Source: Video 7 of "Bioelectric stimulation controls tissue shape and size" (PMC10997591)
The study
The authors grow MDCK-II canine kidney cells in a basement-membrane hydrogel (Geltrex) for about 96 h, until single cells have formed hollow cysts, a single layer of cells around a lumen that sometimes contains cell debris. They apply direct-current electric fields in a perfused bioreactor and film the cysts live, to test how an external field affects them.

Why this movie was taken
It is the field-reversal test on one cyst. The cells express red fluorescent E-cadherin, a cell-cell junction protein (red). Single panel, 40x confocal imaging, 15 min per frame, 13 frames, printed clock 0 to 180 min. Stated schedule: 15 min control without field, 1 h field to the right ("Field ->"), 1 h field to the left ("Field <-"), then about 1 h off; the printed label gives the field state in each frame. Current density 1.1 mA/mm2 (about 7.5 V/cm). Scale bar 50 µm.

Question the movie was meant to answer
Do the size and shape of the cyst, its wall and its lumen change while the field is on, and does the direction of the field, or switching it off, make any difference?

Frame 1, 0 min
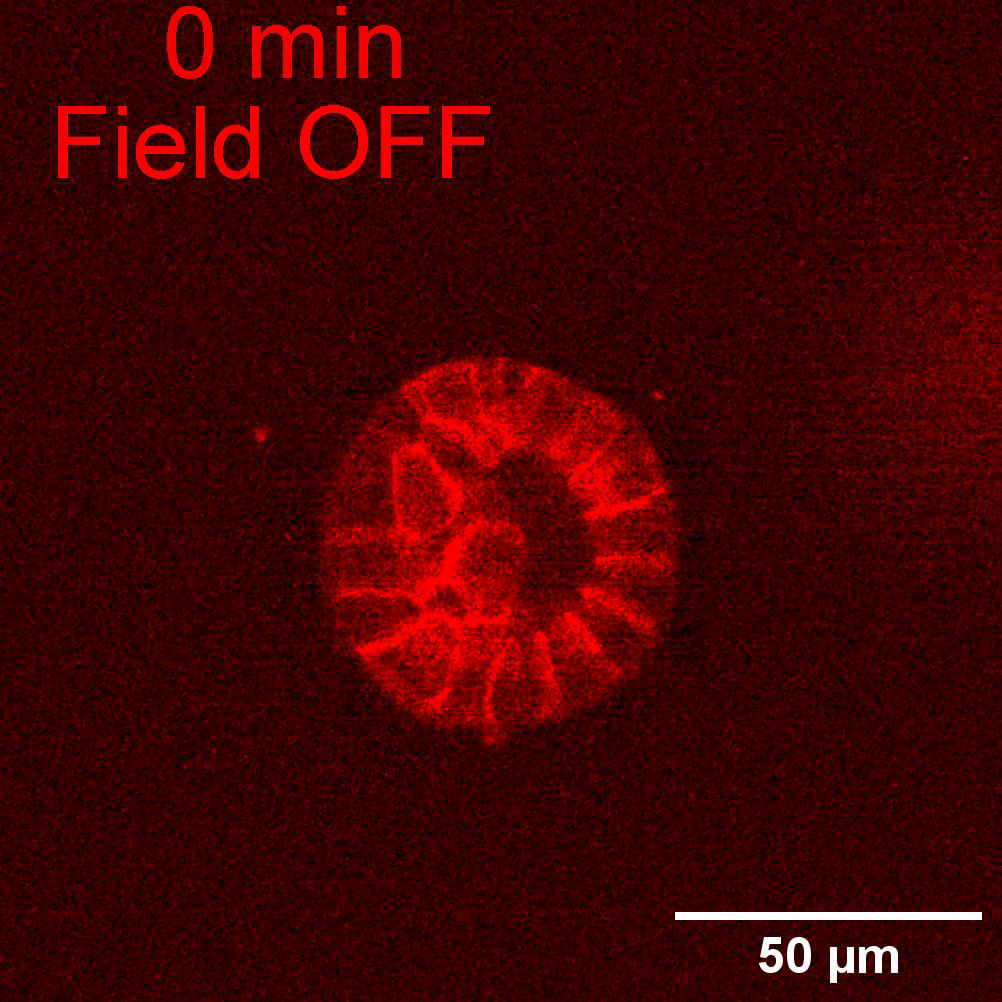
The MDCK-II cells have built a closed, fluid-filled epithelial cyst: a single layer with basal faces against the Geltrex and apical faces around a lumen. E-cadherin joins neighbours along their lateral membranes, so the labelled spokes mark cell-cell contacts and the unlabelled centre marks the lumen. From other work, MDCK cysts inflate by pumping ions, notably chloride through CFTR [PMC3594167], into a lumen sealed by tight junctions; water follows by osmosis, and wall tension and the gel resist the pressure. A direct current must cross or skirt this resistive shell, so it could alter ion and water transport, pull on charged membrane proteins, trigger cytoskeletal responses, or steer the cells to crawl along the wall, as MDCK sheets do in a field [PMC11186957]. Reversing the field tests whether any response has a direction.

With the field off, the cyst is intact and nearly round, about 58 by 62 µm. Tall, columnar cells about 13 µm high form the wall at the pole the scheduled first field arrow points toward (called here the side facing the arrow), with straight radial junctions. The lumen is small and off-centre, because the opposite side looks thicker and less ordered: one outlined cell sits inward of the outer layer, and a rounded, labelled body bulges into the cavity, probably an extra cell or debris. This asymmetry precedes stimulation and must not be credited to the field.

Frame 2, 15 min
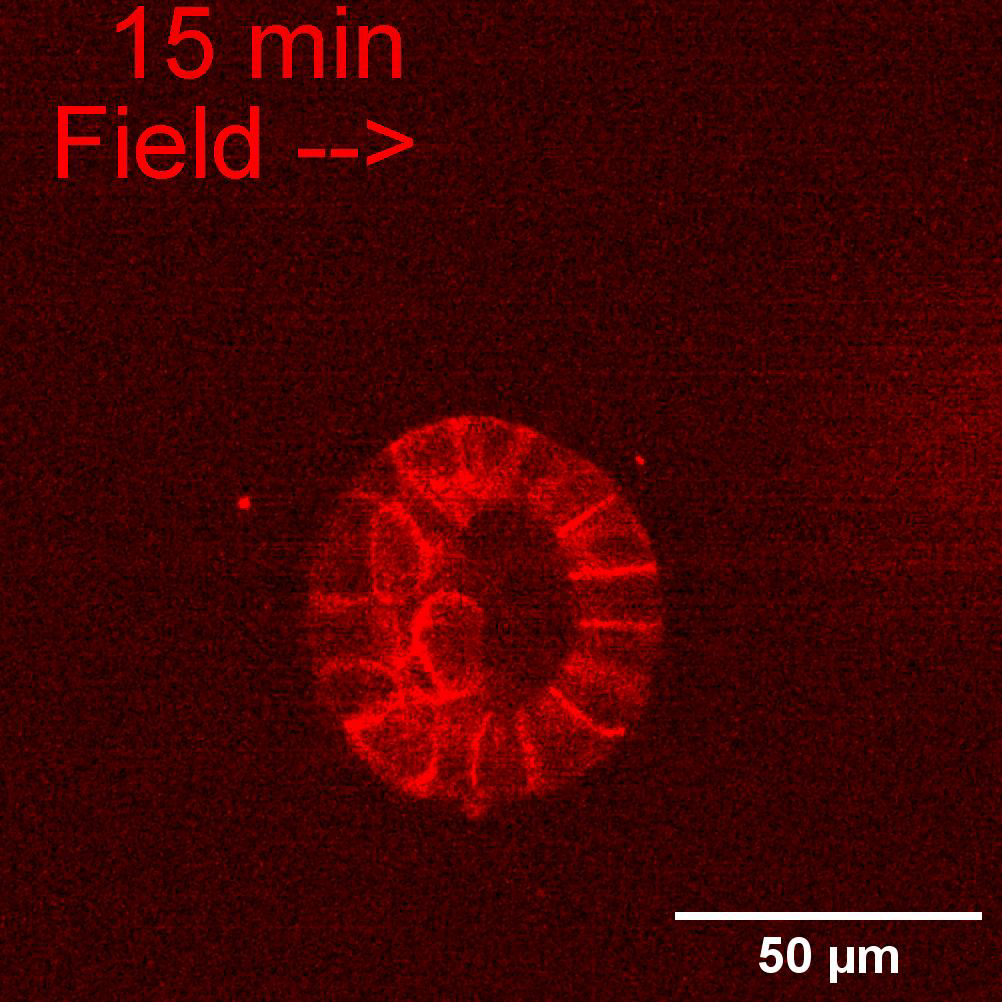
The epithelium has barely changed as a whole: this is the first field-labelled frame, and by the schedule the preceding 15 min was the control, so most of this interval reports baseline behaviour. The cyst keeps its outer size, about 58 by 63 µm, and the columnar cells facing the field arrow stay about 13 µm tall, with continuous E-cadherin junctions. The cyst is displaced about 10 µm, but specks in the surrounding gel move with it, so this is sample or stage drift, not migration toward an electrode.

The open lumen looks larger, roughly 15 by 31 µm against 12 by 25 µm, mainly because the rounded body inside it now reaches less far into the cavity. Fluid secretion or movement of that body could do this, but the sharper junctions suggest a slightly different optical section. With an unchanged outer boundary and wall height, inflation is not established; this section is the better baseline for the field response.

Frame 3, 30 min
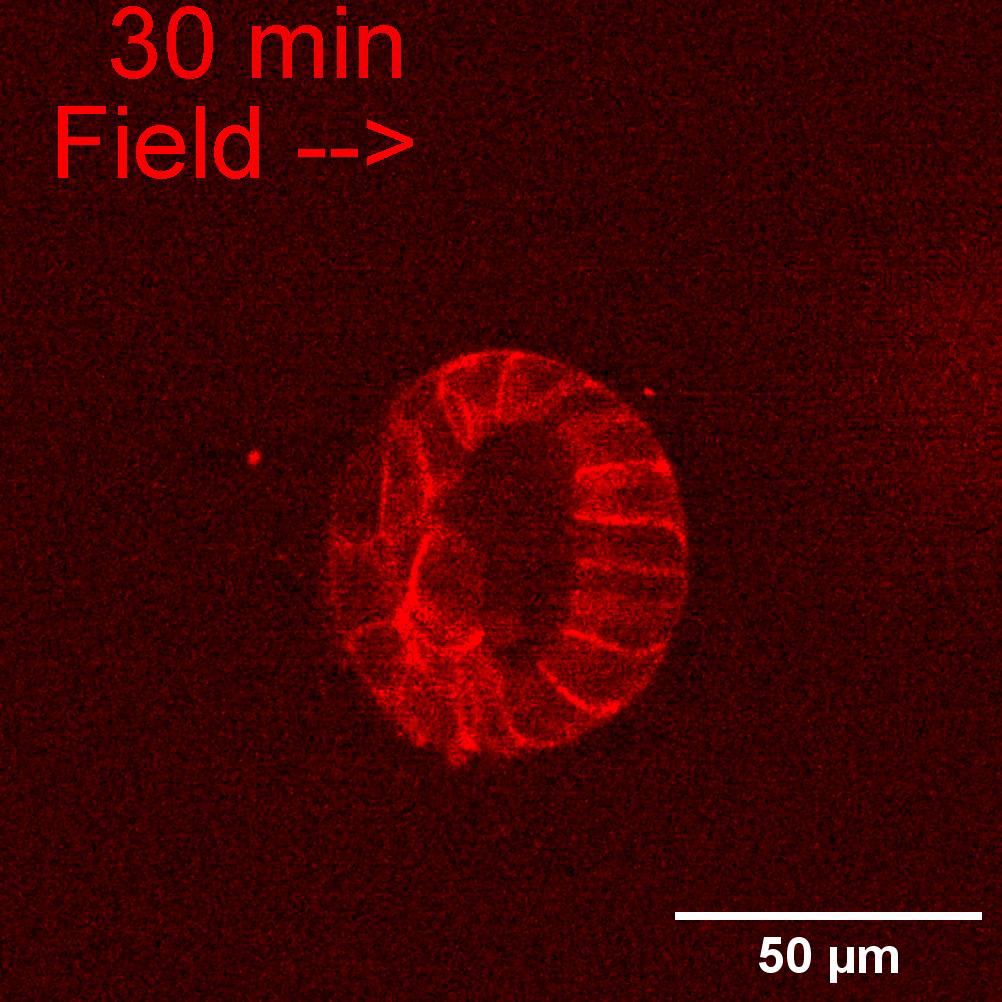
The epithelium shows its first plausible field response: after about 15 min of current, the cells at the pole the arrow points toward have grown taller, from about 14 to 17–18 µm, and still keep continuous E-cadherin junctions. The opposite wall has not matched this: its inner, outlined cell looks narrower and drawn out along the wall. The lumen is larger, about 38 µm long against 31, while the cyst widens little (58 to 59 µm) and lengthens slightly, to about 65 µm, across the field.

The tissue is therefore changing cell shape on one side and probably gaining a little lumen fluid. The one-sidedness fits cells starting to slide along the wall toward the arrow pole, where they would crowd and become taller; nuclei tracked in another stimulated cyst of this study moved that way. At 7.5 V/cm, a resistive cyst this size would also see roughly 30 mV across each pole, directed lumen-to-gel on the arrow side and gel-to-lumen opposite, so unequal ion entry and swelling, or actomyosin-driven columnarisation, remain possible. The gel specks stay as sharp as before, so a shifted optical section is unlikely, and they show that most displacement is drift. Reversal will test the asymmetry.

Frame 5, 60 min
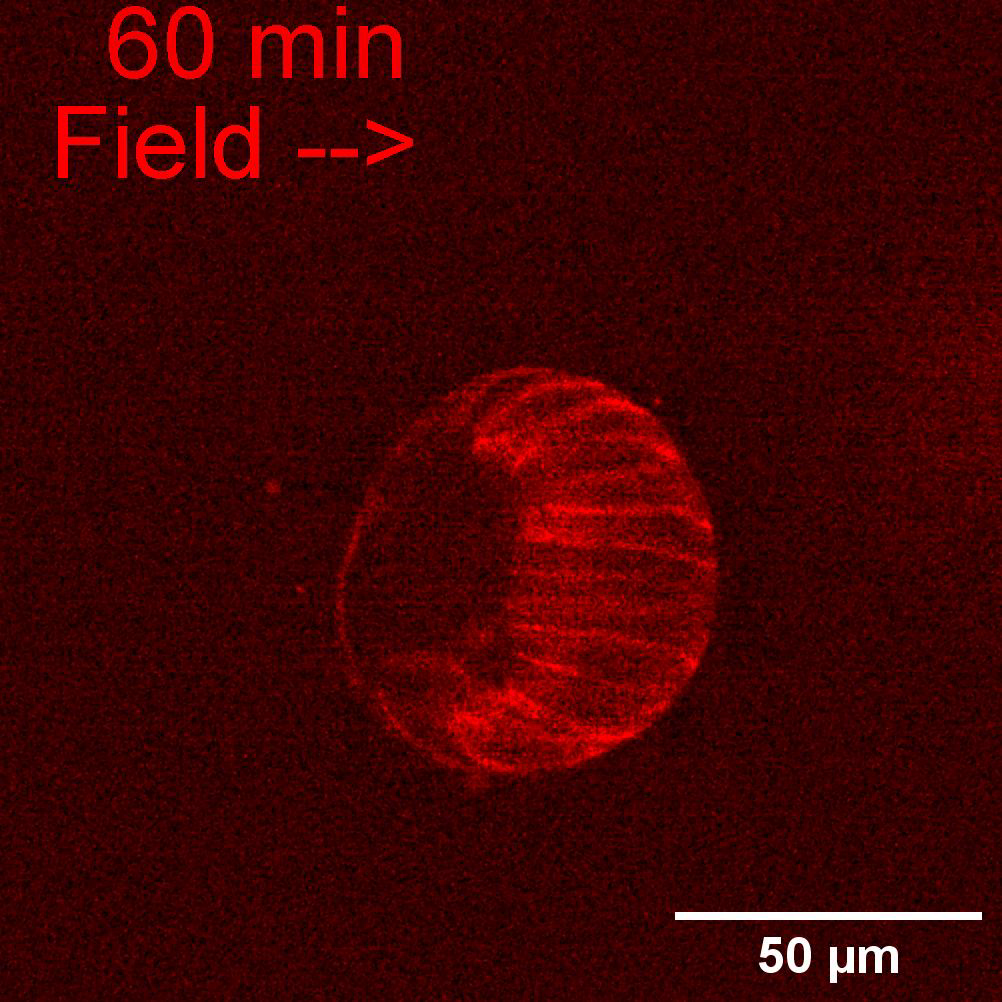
The epithelium is becoming strongly polarised along the field, and the steady progression makes a shift in optical section unlikely as the main cause, although the gel specks dim at 60 min. Cells at the pole the arrow points toward heighten from about 18 to 25 and then 33 µm, roughly 0.5 µm per minute. The opposite wall thins at the same time: at 45 min it is still drawn out in two layers, then its inner outlined cell disappears from this plane, and by 60 min only a thin E-cadherin line a few micrometres thick bounds the cavity there. The lumen therefore shifts away from the arrow, while the cyst widens only from about 60 to 62 µm, so shape change outweighs inflation.

Long junctions span the tall wall and lie closer together near the basal face, about 8 µm apart against 10–12 µm before the response. If the cells narrow equally in the unseen direction, that crowding accounts for most of the extra height with little swelling. It fits cells sliding around the wall toward the arrow and stretching those left behind; tracked nuclei in another cyst of this study gathered on that side, and MDCK sheets move with a field [PMC11186957]. E-cadherin shows no cell paths here, so active columnarisation and some water entry stay open. The epithelium stays closed.

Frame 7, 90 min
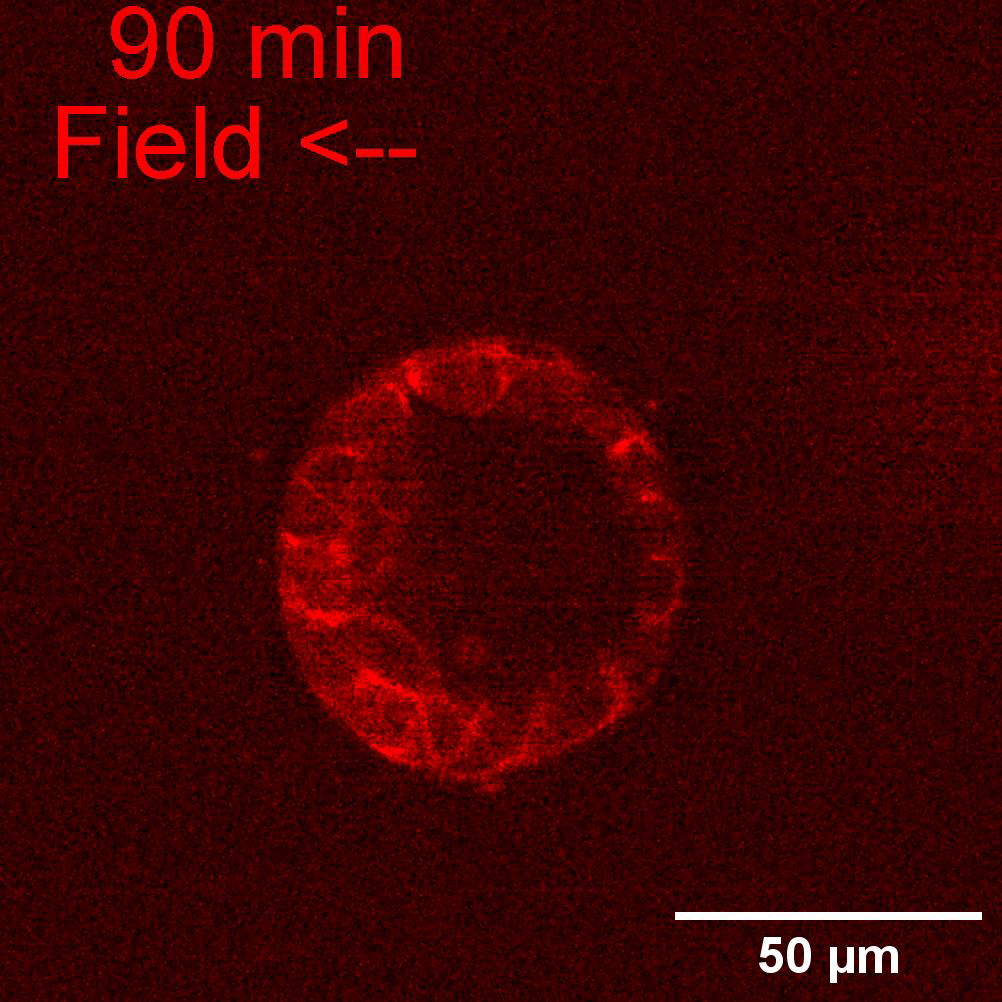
The epithelium inverts its asymmetry, so the thickening follows field direction, and it inflates at the same time. The formerly tall wall shortens from about 33 to 23 and then 7 µm. The formerly stretched wall, now on the side the arrow points toward, thickens from 4–5 µm to a bright layer of roughly 13–18 µm, with dimmer, out-of-focus cells reaching further into the lumen. The schedule puts reversal near 75 min and the gel specks are out of plane in that frame, so the first shortening may be a shifted section or inflation; the inversion is clear only by 90.

The flattened wall keeps short E-cadherin junctions, spaced more widely than before, about 12 µm against 8. That is what would be seen if cells slid off this pole toward the new arrow side and those remaining spread out. Half the circumference, about 100 µm, is too far to cross in this time, but no cell needs to cross it: a short shift of every cell along the wall would thin one pole and crowd the other. Reshaping in place by water exchange or actomyosin could contribute.

The cyst grows from about 62 × 66 to 66 × 72 µm and the lumen widens from 28 to about 41 µm. Inflation is therefore not undone by reversal, consistent with net ion and water entry into a sealed lumen.

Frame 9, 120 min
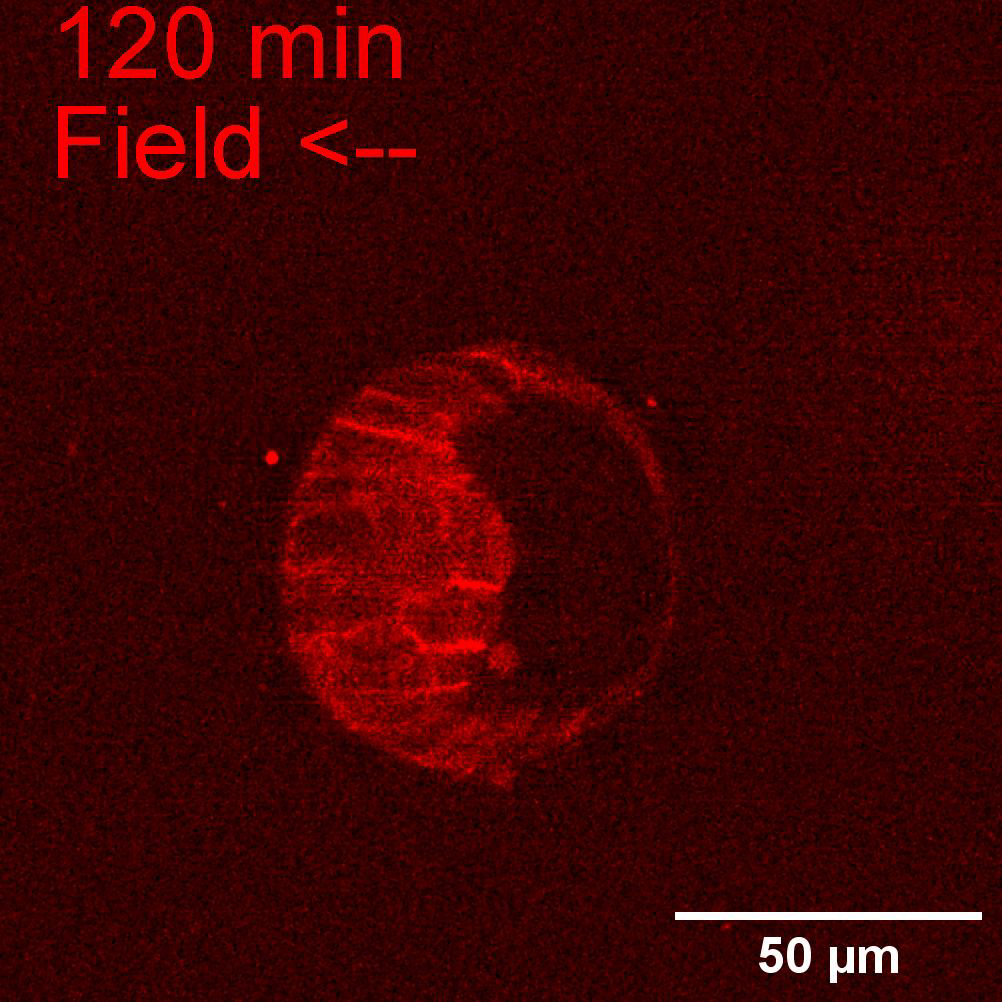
The epithelium now completes the mirror image of its first response: the wall the reversed arrow points toward reaches 32 µm by 105 min, then about 37 µm. It has risen from 4–5 µm in 30 min, about twice the pace of the first build-up, with no sign of fatigue; the exact jump since 90 min is uncertain because that section was out of plane, and this side began with extra cells. The opposite wall loses its short junctions in this plane and thins to a faint line 2–3 µm thick, yet the outline stays closed.

Inflation peaks and then reverses. The cyst reaches about 68 × 77 µm at 105 min, then falls to about 66 × 73, losing roughly 9% of its section area. The gel specks are sharp in both frames and draw about 2.5 µm closer together, so the shrinkage is probably real, with the gel drawn inward. The lumen narrows from 41 to 25 µm across 90–120 min, but since 105 min the tissue area in this section has hardly changed. The lumen is therefore losing area as the whole cyst shrinks, rather than to swelling cells; fluid may be leaking through the stretched wall, being reabsorbed, or being squeezed out.

Overlapping cell outlines give way to long junctions roughly parallel to the field, as expected if cells crowd in from the flanks and align as columns.

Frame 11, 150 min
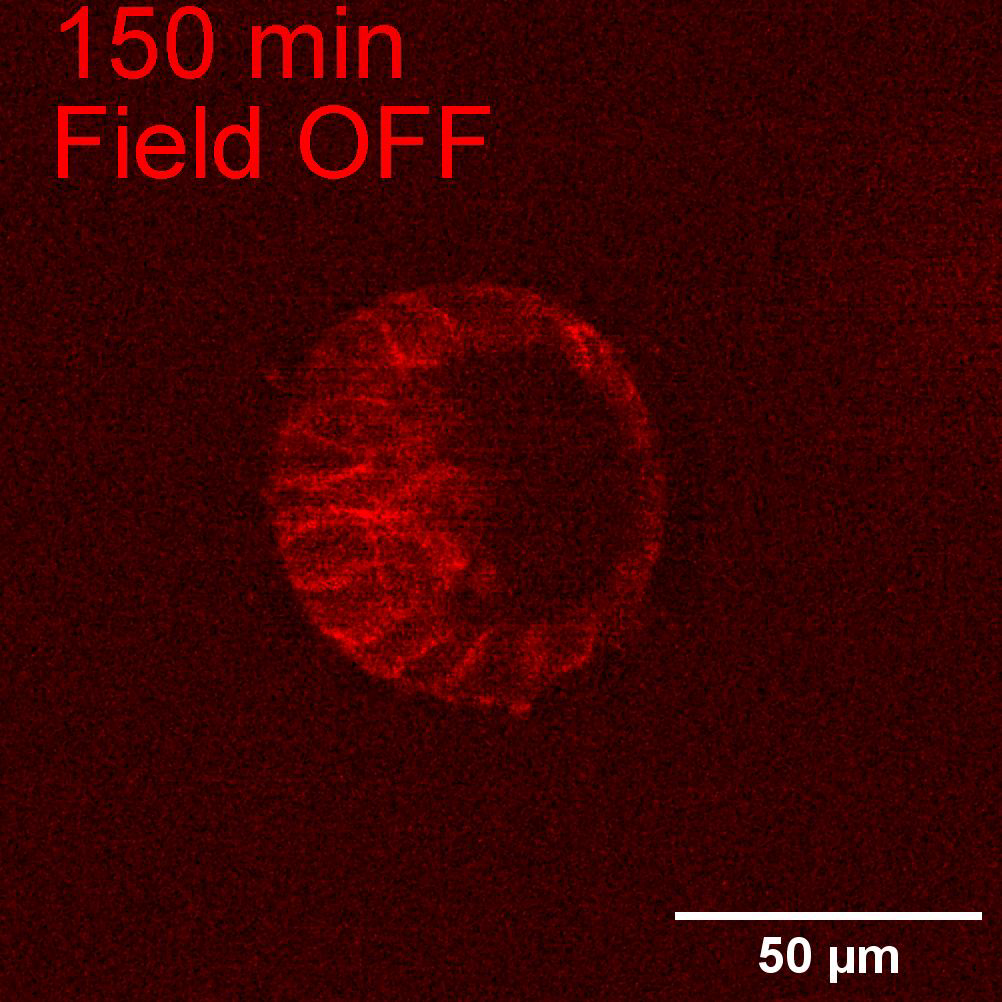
The epithelium starts to relax, but only partly, so its asymmetry outlasts the current. The 135 min frame is the first labelled OFF and by the schedule mostly reports the end of stimulation: the thick wall holds at about 37 µm, a plateau, while the cyst shrinks further, to about 63 × 68 µm. Both gel specks are sharp there, so the deflation that began under the reversed field is probably real and continued to its end.

By 150 min the cells of that wall reach 32–36 µm at most, and nearer 23 µm toward one flank. The stretched wall recovers from 2–3 to about 5 µm and its E-cadherin is easier to see. Cells on one flank show short radial junctions again, and the lumen broadens there. The cyst measures about 64 × 70 µm, so shrinkage has stopped without the field, perhaps with slight refilling; it remains larger than at the start and has not leaked empty. The gel specks have dimmed or left the plane, so a shifted section may contribute.

The wall change is slower than the reversal, when the thick wall lost about 16 µm in 15 min. An opposing field therefore seems to drive the tissue actively. Without it, crowded cells probably spread back down a gradient of tension and density, with slower cytoskeletal and fluid re-equilibration.

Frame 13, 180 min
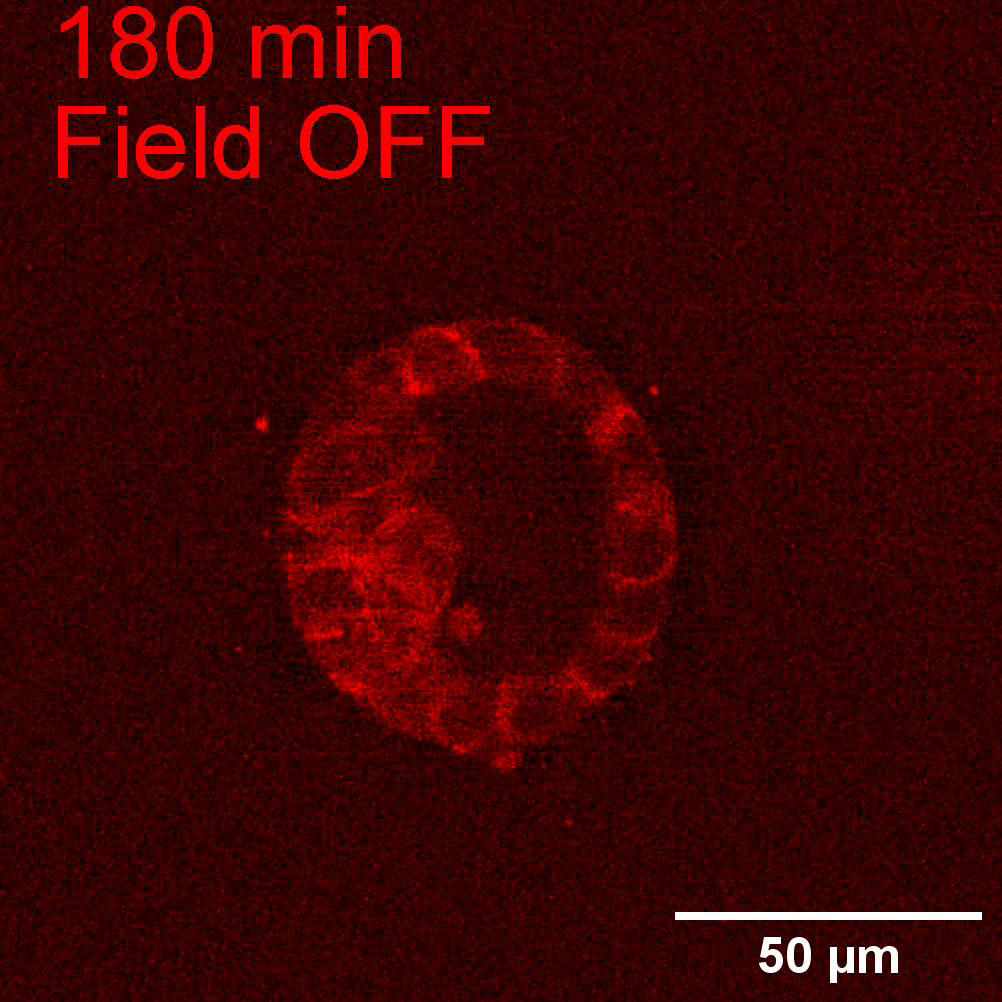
The epithelium is now recovering its original architecture: the two walls converge without any opposing field, so the field-built asymmetry is largely reversible. The stretched wall rebuilds from about 5 to 11–12 µm, near its starting 13 µm, and its cells regain clear outlines and short radial E-cadherin junctions, so they probably stayed joined while flattened. The thick wall falls from about 36 to 32 and then 28–29 µm, and its long parallel junctions give way to overlapping outlines. The gel specks are back in the plane and match between 165 and 180 min, which makes the recent change hard to blame on focus.

Part of the remaining thickness probably predates stimulation, because this side already held an inward cell and a rounded body. The cyst holds steady at about 64 × 73 µm: its section is about 22% larger than at the start, though about 13% below its peak at 105 min. Wall shape thus relaxes while some of the extra volume persists, probably because tight junctions still retain lumen fluid. Another stimulated cyst in this study behaved likewise, evening out its wall after switch-off while losing little size. Cells spreading back along the wall would explain both walls changing together; E-cadherin alone cannot separate that from reshaping in place.

